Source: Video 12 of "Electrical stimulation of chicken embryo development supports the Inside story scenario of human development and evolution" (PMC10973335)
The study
The author films the heads of live chicken embryos, mostly at day 3 of development (about stages HH18-20), dissected out of the egg and amniotic sac and kept warm in buffer. Short electric pulses, cuts or changes in blood flow are used to ask how mechanical forces affect head and brain shape.

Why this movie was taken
It is a control without any electric pulse. One omphalomesenteric artery of an unstimulated embryo was poked with fine tweezers so that it bled slowly, with the aim of lowering blood pressure. The view is a single grey-scale, unstained, white-light side view of the head, including the eye, at 4X. Total time is given as 23 min in the supplement and 25 min in the main text; the file has 35 frames. There is no printed clock, label or scale bar. The black bands at the frame edges change position, probably because the frames were shifted to align them (not stated). The exact stage of this embryo is not given.

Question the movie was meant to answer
Does the head change in size, shape or orientation while the embryo bleeds, and if so how?

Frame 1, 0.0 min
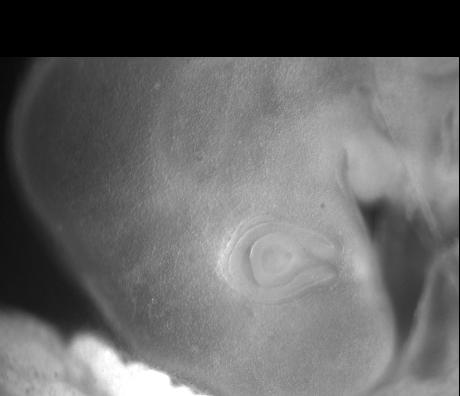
The head of a roughly day-3 chick embryo is a set of thin-walled, fluid-filled brain vesicles, wrapped in loose mesenchyme, vessels and ectoderm. At this age the heart pumps blood through the pharyngeal arch arteries to the head and down the aorta into the omphalomesenteric arteries, which supply the yolk sac. Blood pressure is known to be very low, around a millimetre of mercury, yet it keeps vessels distended. Lumen fluid separately inflates the brain, at only about 15 Pa in somewhat younger embryos (PMC7618324). Opening one omphalomesenteric artery should drain the circulation and test whether blood pressure helps hold the head's size, shape and flexure.

For now the head looks full and smooth. The large dome away from the face, probably midbrain, is dark with a thin rim, as expected of a fluid-filled vesicle that scatters little light, and the forebrain curves round below the eye without wrinkling. The optic cup encircles the lens, and its fissure is still open toward the mouth side. Behind the face, a rounded lobe, probably the mandibular arch, is separated from the eye region by a cleft. Across a dark space, a curved wall faces the forebrain tip; it is probably the heart in its pericardium, which lies there in a strongly flexed embryo. The wound is out of view and no vessels are clearly resolved, so this frame cannot show whether blood loss has already had an effect.

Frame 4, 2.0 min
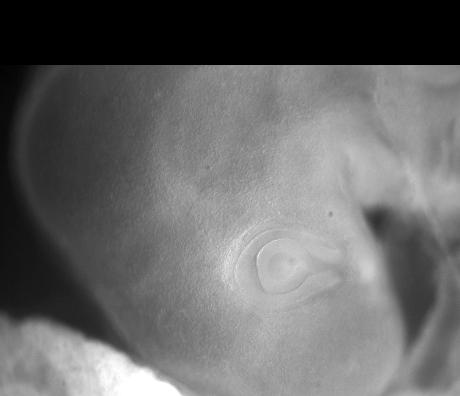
The brain keeps its volume through these first two minutes. The midbrain dome stays smooth and wide, the forebrain keeps its rounded outline, and the skin over the dorsal head neither stretches nor shrinks by more than about one per cent, so any early fall in blood pressure has not visibly deflated the vesicles. That fits the idea that fluid sealed in the neural tube, together with the stiffness of the neuroepithelium, carries much of the load, though blood pressure itself is not measured here.

The head tips slightly forward and then partly back. It turns about 3 degrees, with the forebrain moving toward the heart, by 0.7 min, and recovers roughly 1 degree by 2.0 min. A small flexion would do this, but the embryo is also being recentred and refocused, so disturbance after the wounding is just as likely. The cleft behind the face fades between 0.7 and 1.4 min as the lens margin sharpens, which is focus. The optic fissure remains open; its altered outline probably reflects viewing angle or focus, since closure by tissue fusion normally takes much longer.

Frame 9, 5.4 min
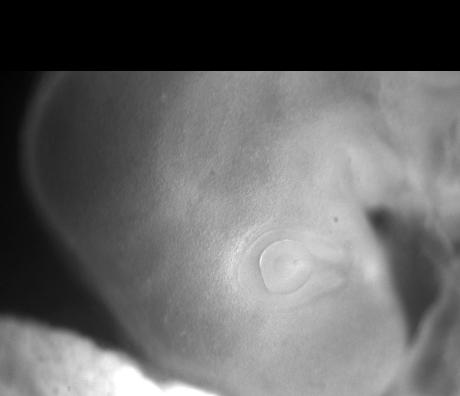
The dorsal head is now narrowing slightly as the embryo bleeds. Its outer margin creeps inward steadily and lies about 3 percent nearer the lens than at 1.4 min, while the skin over it draws together by about 2 percent. The lens keeps its size and the head turns by less than a degree, so neither magnification nor turning in the plane of view explains the retreat.

A slow, smooth retreat without dents would fit a modest loss of vascular distension, with vessels and the surrounding mesenchyme losing volume, or a slight constriction of the brain wall, while the fluid-filled vesicles remain pressurised. A slight roll of the head could also foreshorten it, and one side view cannot fully exclude that.

The early forward tip does not continue. The wall facing the forebrain changes outline from frame to frame, now bulging, now hollowed, while the face beside it moves smoothly. This is probably the heart beating, sampled far too slowly to give a rate, so the embryo is probably still pumping. The optic fissure looks fainter, probably through focus or tilt rather than fusion.

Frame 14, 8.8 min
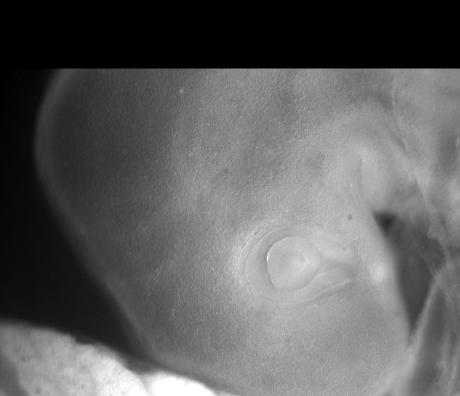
The head stops narrowing and begins to turn backward. Until about 7 min it barely rotates; then the eye and brain start to turn together at a little over a degree per frame, about 2.5 degrees by now, with the midbrain moving toward the neck and the lower forebrain the opposite way. Once this turn is allowed for, the dorsal margin lies no nearer the lens than at 5.4 min, and the dorsal skin draws together by only about 1 percent more. The vesicles stay smooth and inflated.

The arch and neck tissue turn by about the same 3 degrees, so the embryo is tipping as a whole and the neck is not yet clearly unbending. Falling vascular tension or passive settling could both do this; the cause is not visible.

The probable heart wall keeps changing outline between frames, which accounts for the varying width of the space between face and heart. Between 7.4 and 8.1 min, skin texture and thin strands across this space, probably membranes or vessels, sharpen abruptly with focus. The optic fissure is clear again, confirming that its earlier fading was not fusion.

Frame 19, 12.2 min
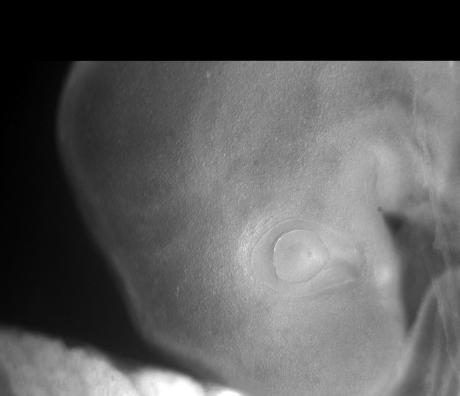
The head is now clearly turning, mostly as one body, rather than collapsing. Relative to the lens, the midbrain swings toward the neck, the lower forebrain swings the other way, and the optic fissure tilts with them. Together they turn steadily by about 6.5 degrees. The pale tissue below the forebrain does not follow, so the camera has not simply rotated.

This turn accounts for the midbrain margin's further approach to the lens in this interval: once it is allowed for, the dorsal outline keeps its distance, while the dorsal skin draws together by only about 1 percent. Tissue of the arch and neck turns by about 5 degrees, so most of the embryo is tipping together, with at most a degree or two of unbending, and the gap between face and heart stays open.

The lens keeps its size and the vesicles stay smooth. The direction is backward, opposite to normal head flexure, as would be expected if falling vascular pressure were relaxing whatever holds the head flexed. Passive settling would look the same.

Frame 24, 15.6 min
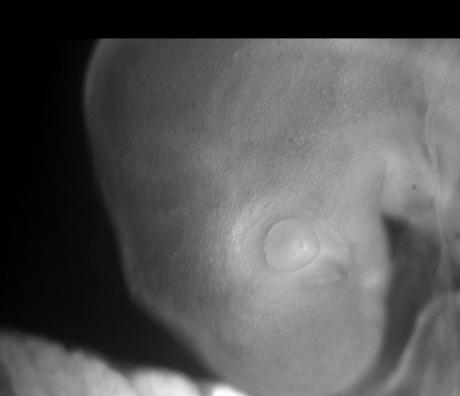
The head turns faster and the dorsal brain constricts at the same time. The forebrain outline, optic fissure, nasal region and facial cleft rotate about the lens by roughly 10 degrees, against 6 to 7 before, the rate rising from about 1.4 to 3 degrees per frame. The arch and neck turn only about 6 degrees, so the head is now unbending from the neck by about 4 degrees as well as tipping with it, and the space between forebrain tip and heart widens.

The dorsal outline comes about 4 percent closer to the lens even after allowing for rotation, and its bend above the forebrain is more angular. The skin over it draws together by 3 to 5 percent along both axes, and fastest when the turn is fastest. A rigid roll would foreshorten mainly one axis, so a real shrinkage of the dorsal head is likely. The lens keeps its width, which excludes a change in magnification, although the eye region narrows slightly in one direction, so some tilt is present too.

Loss of vascular support, active constriction of the brain wall, or leakage of lumen fluid could each shrink it; nothing here separates them. The probable heart wall still changes outline between frames.

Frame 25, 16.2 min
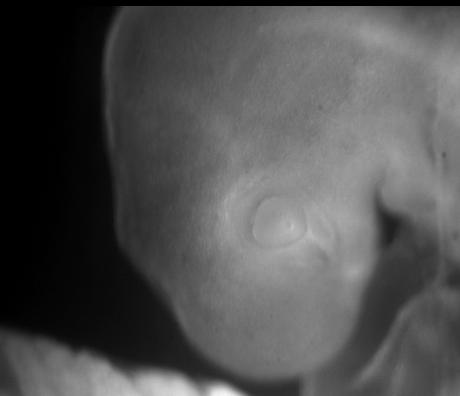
The head is suddenly about 10 degrees further round, in the same backward direction, and the dorsal brain is smaller. The optic fissure, nasal region and brain outline all take part. The dorsal skin draws together by about 4 percent along both axes and the outline lies about 2 percent nearer the lens, whose width does not change, so the brain constricts while it turns.

Whether this was a real jerk is doubtful. Compared with the step before, the turn, the shrinkage and the slide of the embryo through the field all grow by the same three- to fourfold, and focus and brightness change at once. That is what an interruption of two to three minutes for refocusing would produce while a steady motion went on, though no clock is printed to prove it. A slip, or release of a contact that had held the head, remains possible, but would not obviously multiply shrinkage by the same factor. A muscle twitch is less likely, since neck movements are known to begin at about this age or later.

The arch and neck turn only about half as far, and the forebrain moves away from the heart. The head therefore unbends from the neck as well as turning with the body.

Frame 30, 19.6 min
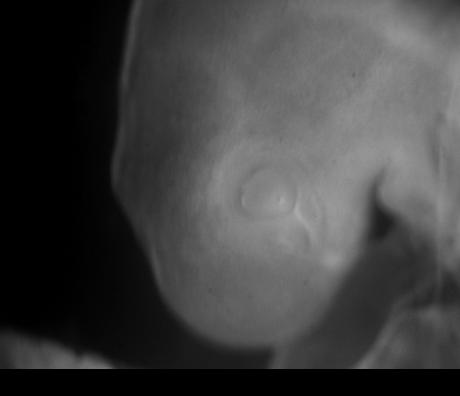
The head does not spring back. It keeps turning the same way at a steady 2 to 3 degrees per frame, the optic fissure, nasal region and dorsal bend rotating about the lens by roughly 12 degrees more. A brief twitch or knock should have recoiled or stopped, so a persistent imbalance is likelier, such as slow settling or gradual loss of tension as the vessels drain.

The arch and neck turn by only about 7 to 8 degrees and the space between forebrain and heart roughly doubles, so the head is still unbending. The probable heart also changes: its dome draws back from the face, its outline now shifts smoothly instead of flickering from frame to frame, and by the end a dark slit separates it from a thin covering, perhaps the pericardium. A weakening, emptying heart would do this, but a changed view of its margin would too.

The brain keeps constricting without wrinkling. The dorsal skin draws together by 3 to 5 percent along both axes and the outline comes about 2 percent nearer the lens, while the lens stays constant and the nasal region does not approach it. The loss is therefore dorsal rather than uniform. The midbrain crown has left the view, so its volume cannot be judged.

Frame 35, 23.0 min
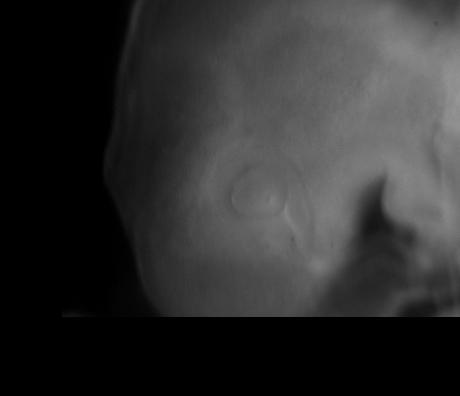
The backward turn now runs out. The eye and brain rotate about 7 degrees further by 21.6 min, stop at 22.3 min and turn back by about 2 degrees at the end, leaving about 5 degrees. The arch and neck turn back more, by about 5 degrees in the last two frames, so the body is tipping forward while the head goes on opening from it. The facial cleft moves roughly a tenth farther from the lens and the dark wedge behind the face widens, as unbending would predict. The whole head also slides through the field by about two lens widths, increasingly fast, if the camera marks are a fixed reference, so loose support or settling contributes.

The slit between the probable heart and its thin covering widens. This suggests that the heart is emptying or being drawn away from the covering, but whether it still beats cannot be told.

The visible brain wall remains smooth and its outline keeps its distance from the lens, although the dorsal skin still draws together by 2 to 3 percent. Compared with 1.4 min, the dorsal outline lies about 8 percent closer and its skin has drawn together by over a tenth: a dorsal shrinkage without collapse. Much of the midbrain and now the forebrain tip are out of view. Without measured pressure or an unbled embryo, blood loss cannot be named as the cause.

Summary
The day-3 chick head is a set of fluid-filled brain vesicles wrapped in mesenchyme and vessels. Lumen pressure is known to expand the brain (PMC7618324); blood pressure keeps the vessels distended. Bleeding from one omphalomesenteric artery should remove some of that vascular support.

After a small forward tip by 0.7 min, the dorsal head narrows by about 3 percent between 1.4 and 5.4 min with almost no turning. From about 7 min the head turns backward, the midbrain toward the neck and the forebrain away from the heart. By 15.6 min it turns faster and the dorsal brain constricts with it. A further 10 degrees appear in one step at 16.2 min, perhaps across a gap in recording. The turn reaches about 47 degrees by 21.6 to 22.3 min and then reverses by about 2 degrees. Arch and neck turn about half as far, so roughly half of the movement is unbending and half is tipping of the body. No visible vesicle collapses or wrinkles.

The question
Orientation clearly changes: 0.0, 12.2, 16.2 and 23.0 min show a progressive backward (retrograde) rotation, with the space between face and heart opening late. Size falls dorsally: from 1.4 min the dorsal outline comes about 5 percent closer to the lens by 15.6 min and about 8 percent by 19.6 min, and the skin over it draws together by more than a tenth along both axes, which a rigid roll alone would not do. The lens keeps its width and the nasal region does not come nearer it, so shrinkage is not uniform. Shape changes too: the dorsal outline is nearly straight at 0.0 min, bent by 12.2 and sharply bent at 16.2. Some tilt is present, and the midbrain crown and forebrain tip leave view.

Other movies of the study fit a link with circulation: the head widens and flexes slightly forward when the heart speeds up (Video 8), and shrinks and turns back about 25 degrees as the heart weakens (Video 11). But an unstimulated embryo also shrank by about 6 percent and turned back about 5 degrees after handling (Video 19). Blood pressure was not measured and there is no matched unbled embryo, so bleeding is a plausible cause, not an established one.

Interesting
1. Turning and dorsal constriction speed up together from about 14 to 16 min. A constricting brain wall may unbend the head, or both may follow from falling pressure. The apparent swing at 16.2 min multiplies turn, shrinkage and drift by about the same factor, so a recording gap is likelier than a slip. Confidence in the coupling is moderate. Time-stamped filming with pressure recorded would test it.

2. The brain outline bends above the forebrain rather than wrinkling evenly. A brain-region boundary may act as a hinge as support falls, or tilt may expose an existing contour. The outline also becomes notched as the heart weakens in Video 11. Confidence in a real deformation is moderate. Three-dimensional imaging during bleeding, followed by restored perfusion, would separate these.

3. The probable heart wall changes outline between frames until 15.6 min, then moves smoothly and separates from a thin covering after about 19 min. The heart may be weakening as it empties, but the view also changes. Confidence is low to moderate. Fast filming of the heart would test it.

4. The optic fissure narrows from an open wedge at 0.0 min to a thin slit at 23.0 min, while the lens keeps its size. Tilt and focus are the likeliest causes; optical sections before and after bleeding would test this.

